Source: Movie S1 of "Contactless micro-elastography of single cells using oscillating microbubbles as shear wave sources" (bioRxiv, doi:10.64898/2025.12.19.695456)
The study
The authors place a gas microbubble near a living cultured megakaryocyte (MEG-01 line) on the bottom of a tank of culture medium and drive the bubble with a continuous 30.8 kHz ultrasound signal. They film the cell in bright field at 120,000 frames per second and compute tiny movements inside it by phase tracking. They ask whether such vibrations can be used to probe the cell's mechanical properties.

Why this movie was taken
It is one of three movies of the displacement field, each filtered to a different frequency band. This one keeps 14.7-16.3 kHz, around half the driving frequency. It is a computed map, with no fluorescent marker. Colour shows the X (horizontal) component of displacement: red positive, blue negative, white near zero; the colour bar runs from -1 to 1 without a printed unit. The area outside the cell is blank and the bubble is not shown. Axes X and Z are in µm (about 42 µm across). The printed clock runs from 0 to 824 µs over 100 frames, about 8.3 µs apart.

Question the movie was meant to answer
How does the displacement pattern inside the cell behave in space and time in this frequency band?

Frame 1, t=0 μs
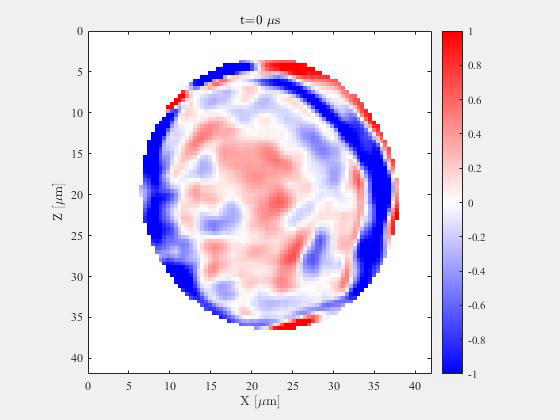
A single living MEG-01 cell, from a human megakaryoblastic line, is being shaken by a nearby gas microbubble. It is about 31 µm wide, and cells of this line are typically large, with a big, often lobed nucleus. In animal cells generally, an actin cortex under the membrane, a cytoskeletal network in fluid cytoplasm and a usually stiffer nucleus make a viscoelastic body, so elasticity carries shear motion through it while viscosity damps it. The band kept here contains 15.4 kHz, half the drive. Bubbles often respond at this subharmonic through shape oscillations, which is probably the source here, though the bubble is not shown. One cycle lasts about 65 µs, far too fast for cytoskeletal remodelling or active cell movement, so the experiment probes passive mechanics.

At this instant the cell is already vibrating, and unevenly. Much of its periphery on both flanks is displaced strongly in negative X, reaching the scale limit, while much of the interior moves weakly in positive X, broken into opposing patches a few micrometres across. The cell is therefore deforming internally, not shifting as a rigid block. Thin opposite-signed strips at the outer margin may partly reflect tracking error at the optical edge. Nucleus and cytoplasm cannot be assigned here, and one frame cannot separate travelling from standing motion.

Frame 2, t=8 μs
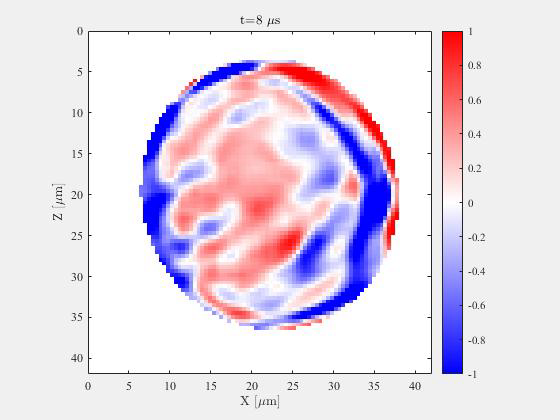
The cell's passive vibration has changed shape, not just strength, in about an eighth of a cycle at 15.4 kHz, so its parts are not all moving in step. Along the +X flank, the band displaced toward negative X has shifted inward by roughly 1-2 µm. The positive strip outside it has thickened to about 3 µm on the low-Z side, while the outer part of the negative band has faded on the high-Z side. Such a drift is what a shear disturbance entering from the periphery would probably give, although overlapping standing modes with different phases could mimic it.

The interior responds differently: its positive patches strengthen and merge, and the negative rim of the -X flank breaks up toward high Z. Differences in stiffness or viscosity between regions could produce this, as could waves meeting from several sides. The low-Z strip's broad, coherent growth makes pure edge-tracking error a less likely explanation there.

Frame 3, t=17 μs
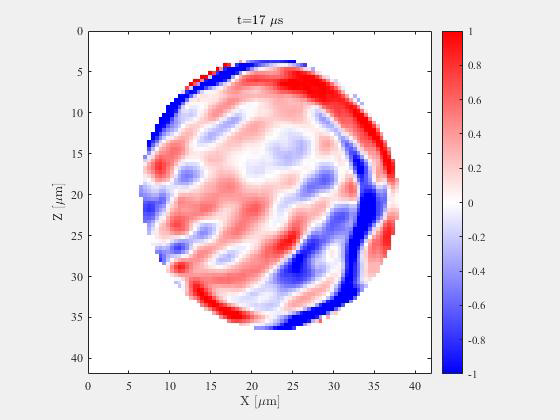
About a quarter cycle into the record, the cell's +X margin is swinging from negative to positive X displacement, with deeper cytoplasm lagging behind it. The positive layer on the low-Z side has thickened to about 4 µm, and the formerly fading high-Z part of this flank has now turned positive. The negative band beneath has narrowed and its centre has moved inward by up to about 1 µm, but its inner edge has hardly moved. That fits a phase delay from surface to interior, as in a damped shear wave, though a simple inward-moving front describes it less well than the last note implied.

The -X flank is reversing piecemeal: a positive patch replaces part of its negative rim, and the high-Z margin strengthens. In the interior, the merged positive region is weakening and separating into oblique bands, with an opposing patch extending into it. Interference or uneven viscoelasticity could cause this; the map alone cannot tie these bands to nucleus or cytoskeleton.

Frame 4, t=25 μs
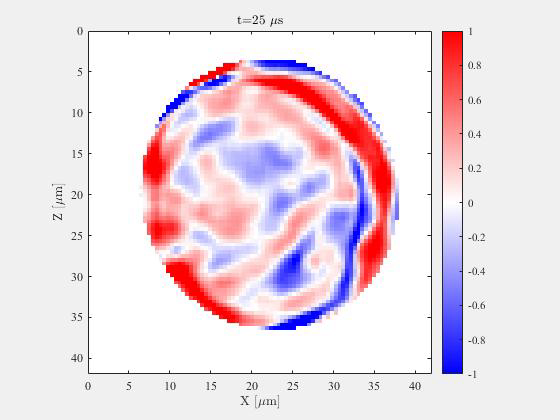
The cell's periphery has now largely reversed since the start, with most of both flanks displaced toward positive X. The filter imposes this roughly 65 µs rhythm, so the informative part is the uneven timing across the cell. On the +X flank, the low-Z positive layer's core has moved inward by up to about 1 µm as a thin negative layer appears outside it. That succession favours a shear disturbance entering from the surface, though edge tracking may contribute to the outermost strip. Toward high Z, the older negative band narrows almost in place, so overlapping waves or standing components remain plausible.

The -X margin has completed much of its piecemeal reversal, but its low-Z part still lags. Deeper in the cell, a negative region has enlarged and strengthened near the centre as surrounding positive motion weakens. This out-of-step centre could reflect propagation delay, interference or a stiffer nucleus; the map cannot identify which.

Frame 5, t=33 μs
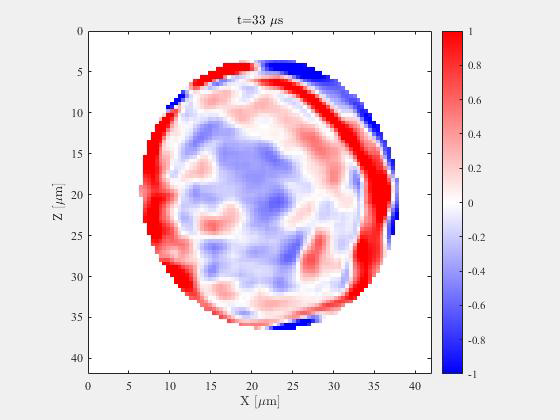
The cell has completed about half a 15.4 kHz cycle and, in broad outline, reversed its starting state: both flanks now move toward positive X and much of the interior weakly toward negative X. A narrow filter makes that reversal nearly inevitable, so it says little about mechanics. The persistent opposition of margin and interior says more: the cell keeps deforming, with much weaker X motion inside. Viscous damping could cause that, as could stiffer contents or motion along other axes.

On the low-Z +X side, the new negative layer has thickened to about 2-3 µm, narrowing the positive layer mainly from outside. Toward high Z, the positive layer has advanced inward by roughly 1-2 µm as the old negative band nearly vanishes, weakening my earlier in-place reading there. Both favour inward phase travel, probably a damped shear wave. Deeper, negative patches merge while others fade or reverse locally, so interference or standing components remain likely.

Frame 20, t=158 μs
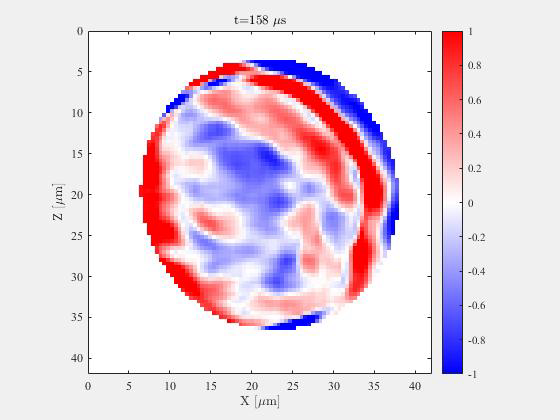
Nearly two 15.4 kHz cycles later, the cell is vibrating passively in much the same layout: both flanks are again mostly positive, the low-Z +X margin is negative outside a positive layer, and the centre is negative.

The notable change lies deeper, where vibration is building up. The centre's peak swing rises from about 0.4 of the scale in the first cycle to about 0.6 in the second, so the broader arc and deeper negative centre are not merely another phase of the same motion. A cell can hardly remodel in 0.1 ms; a strengthening source is likelier, though a narrow filter blurs any onset.

The last cycle sharpens the wave reading. In the low-Z +X margin, new layers of alternating sign appear at the surface and move inward, like a damped shear wave, at roughly 0.15 m/s. Deeper motion travels too: a negative arc inside that margin at 125 µs shifts about 7 µm inward and becomes the negative centre by 150 µs, at roughly 0.3 m/s. Small patches elsewhere suggest overlapping waves or structural differences, neither yet attributable to the nucleus.

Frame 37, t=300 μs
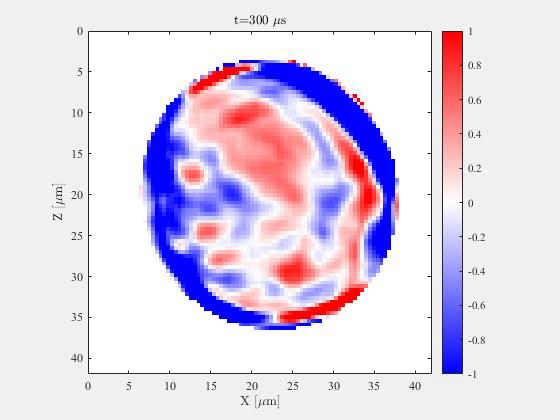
The cell is still vibrating passively, and its interior is still gaining strength. The pattern seen at 158 µs returned after two cycles, near 283 µs, but motion deeper than about 6 µm was then roughly 1.5 times as strong and the centre had reached the scale limit. The present map is about a fifth of a cycle beyond that return, so it looks weaker.

The interior does not simply swing in place. The negative arc inside the +X flank at 250 µs moves about 7 µm inward and becomes the negative centre by 275 µs; the positive arc behind it then spreads inward and replaces that centre by 300 µs. Small foci near the -X flank instead flip sign without moving, perhaps fixed organelles or local stiffness differences, though uneven tracking contrast could contribute.

At the low-Z +X margin, a negative layer entered from the surface and thickened to about 4 µm as the older positive layer shrank mainly from outside. Phase moves inward here at roughly 0.15 m/s, about half the deeper rate, so the rim may carry the motion differently, or its optical edge may distort the tracking.

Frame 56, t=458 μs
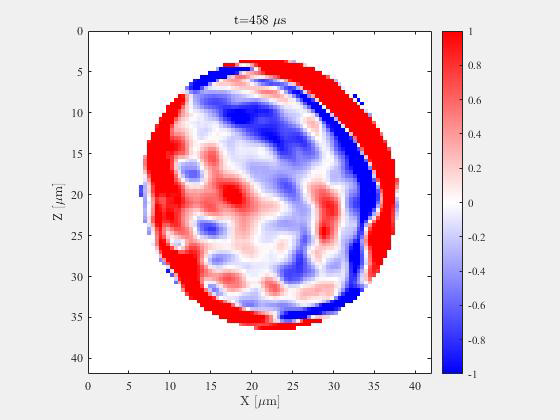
The cell is still in passive vibration, with its deeper motion now nearing a plateau. About two and a half cycles after 300 µs, the map is close to a sign-reversed copy of the earlier one, but stronger inside: both flanks are positive, and the interior arc and the small foci near the -X flank have flipped where they were. That persistence of layout fits fixed structural differences within the cell.

The two flanks reverse differently. On the +X side, a positive layer appears at the surface near 441 µs and thickens to about 3 µm, as the negative layer beneath shifts inward and narrows. The -X flank stays largely negative until 449 µs, then turns positive almost together, closer to standing motion. The disturbance probably enters mainly on the +X side, but the bubble is not shown.

Inward travel again continues below the rim: from 433 µs a negative band deep to it strengthens, then broadens inward by a few micrometres toward the centre. It arose beneath a thin positive strip, so overlapping waves probably contribute.

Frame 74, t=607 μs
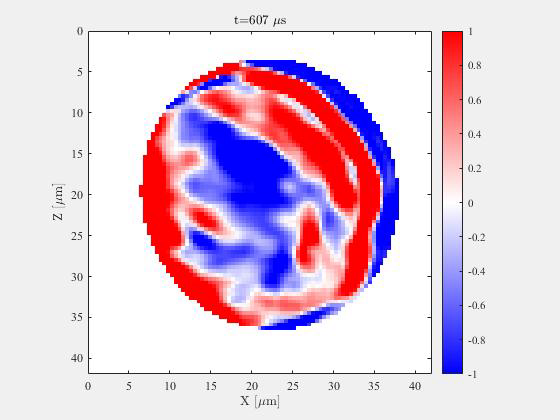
The cell is still a passive vibrator whose mechanics have not visibly changed: two cycles after 458 µs, near 588 µs, its pattern is broadly the same. The present map, about a third of a cycle further on, is close to a sign-reversed copy of 574 µs, as narrow filtering would encourage.

Deeper motion is travelling. Between 583 and 607 µs, the negative arc inside the +X flank moves about 7 µm inward and becomes the negative centre. That apparent travel, roughly 0.3 m/s, suggests shear motion reaches well past the rim, heading from the +X, low-Z margin toward the -X side.

It is not one simple wave, however. The positive arc behind it appears near 591 µs while a negative remnant still separates it from the positive rim layer, and both then strengthen. A thin, weakly moving seam remains between them, about 6 µm beneath the surface, in the same place as half a cycle earlier. In the companion maps of this cell near 31 and 46 kHz, a weak line lies within about 1 µm of it. An interference node should shift with frequency, so a fixed boundary or a poorly tracked line is likelier; calling it the nuclear edge would be a guess.

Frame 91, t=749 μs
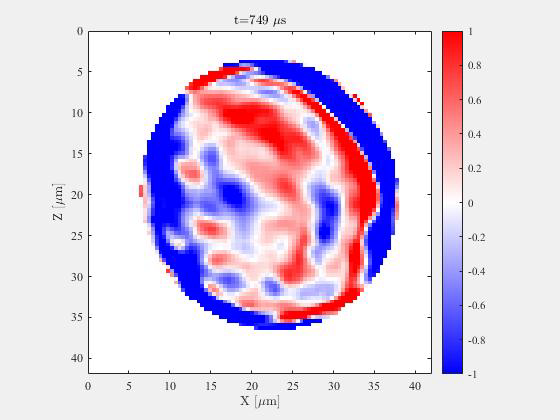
The cell is still in the same steady, passive vibration. After about two cycles, near 741 µs, the pattern at 607 µs had returned almost patch for patch, so nothing suggests a lasting change in its cytoplasm or skeleton.

Deep to the +X flank, a positive patch drifts 3-4 µm inward between 716 and 749 µs, and a negative patch takes its original place. The neighbouring positive arc also spreads inward and displaces the negative centre. The weak seam stays near its earlier position while the motion around it reverses, as a fixed boundary or poorly tracked line would.

The rim behaves differently. Most of the +X surface layer reverses within about 8 µs, and the -X flank follows about one frame later.

Reversals cross the cell in order: a positive swing begins at the +X surface near 702 µs, reaches the arc near 719 µs and the centre near 748 µs, an average of about 0.35 m/s. That is close to viscous shear in water at this frequency (about 0.4 m/s), so speed alone does not give stiffness. But such a wave in water would fade to about a third every 5 µm, while strong motion reaches this cell's centre; elasticity, or vibration entering from several sides, could explain that.

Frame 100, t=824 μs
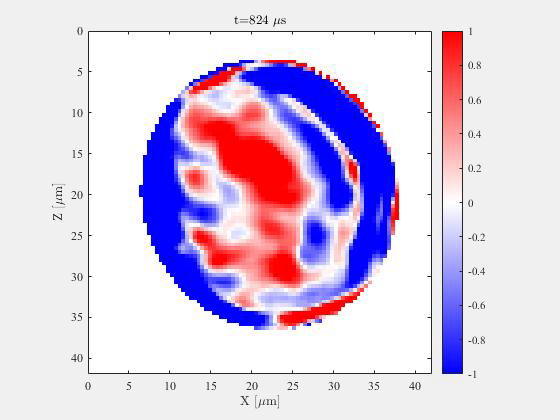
The cell ends the record in the same passive vibration: about one cycle after 749 µs, at 816 µs, its map nearly repeats, and the 824 µs map is close to a sign-reversed copy of 791 µs.

The last half cycle repeats the handoff seen at 583-607 µs with opposite sign. From 791 to 824 µs, the positive arc inside the +X flank spreads inward and becomes the positive centre, while a negative arc forms where it had been. The small foci near the -X flank flip almost in place, and the weak seam persists.

One reversal can be followed right across: the swing to negative begins at the +X surface near 735 µs and reaches the arc near 751 µs, the centre near 780 µs and the -X flank near 810 µs. The -X flank therefore appears to run more than a full cycle behind the +X surface; it only looks nearly in step, about a frame late. Net travel from +X toward -X thus coexists with fixed features, probably through overlapping waves in an uneven viscoelastic body.

A 1.6 kHz-wide filter smooths changes faster than roughly 0.6 ms, so repetition only weakly supports unchanged mechanics. The stable spatial pattern is firmer, but X motion alone cannot assign it to nucleus or cytoskeleton.

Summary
A nearby bubble shakes a living MEG-01 cell, which responds as a passive, uneven viscoelastic body. In this band the X motion reverses about every 32 µs, a 65 µs cycle near half the drive, over almost 13 cycles. The motion has a net direction: reversals begin at the +X, low-Z margin and pass inward through an arc to the centre, then to the -X flank. One swing to negative ran from the +X surface at 735 µs to the arc at 751, the centre at 780 and the -X flank at 810 µs. The flanks look nearly in step, with the centre mostly opposed, because they are a little over one wavelength apart (about 23 µm). Phase speed across the cell averages about 0.35 m/s, and about 0.15 m/s in the outer few micrometres. Small foci and a thin seam stay fixed, so overlapping or locally standing motion is superposed.

The interior also grows. The centre's swing is about 0.4 of the scale in the first cycle and 0.6 in the second; the centre reaches the scale limit by about 280 µs, and interior motion levels off near 450 µs. The fragmented early interior becomes coherent, and from about 300 µs its layout hardly changes.

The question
The movie answers this largely. Displacement is non-uniform, oscillates near 15.4 kHz (a rhythm the filter imposes) and travels from +X toward -X, with about three times more spatial-wave energy in that direction than the reverse. The 30.8 kHz map of the same cell is the useful contrast: there the cell splits into regions moving in phase or in opposition, a standing pattern with no net direction. The handoffs at 583-607 and 791-824 µs show the travel best. The movie does not establish a single plane wave, a stiffness value or the source of this band. Only X motion is mapped, the scale saturates, the bubble is hidden, and all speeds rest on the printed axes.

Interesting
1. Interior vibration grows in this band and, in the companion maps, near 46 kHz (3/2 of the drive), but not steadily at 30.8 kHz. Growth only at half-integer multiples of the drive points to the bubble's subharmonic shape oscillation building up; stiffening of the cell or a general filter onset should affect all bands. Elsewhere, a 25 µm bubble driven at 16.6 kHz stayed spherical for about 14 cycles before surface modes appeared (PMC13028647). I am confident of the mapped growth, fairly so of the cause. Film bubble and cell together and compare unfiltered amplitudes.

2. A thin, weak seam lies about 6 µm inside the +X flank, within about 1 µm of the same place near 15, 31 and 46 kHz. A node should move with frequency, so a cortical or nuclear boundary, or a line of low tracking contrast, is likelier. Its persistence is well supported; its identity is not. Label nucleus and actin, then move the bubble.

3. Waves cross the cell at a speed near viscous shear in water (about 0.4 m/s), yet strong motion persists far beyond the roughly 5 µm over which water would damp it. Elasticity of the cytoskeleton and nucleus could sustain it, as could entry from several sides. I am fairly sure of the travel, unsure that its speed is a material property, least of all in the slower rim, where optical edge artefacts may act. Test with intracellular beads, a different focal plane, and actin disruption by latrunculin.

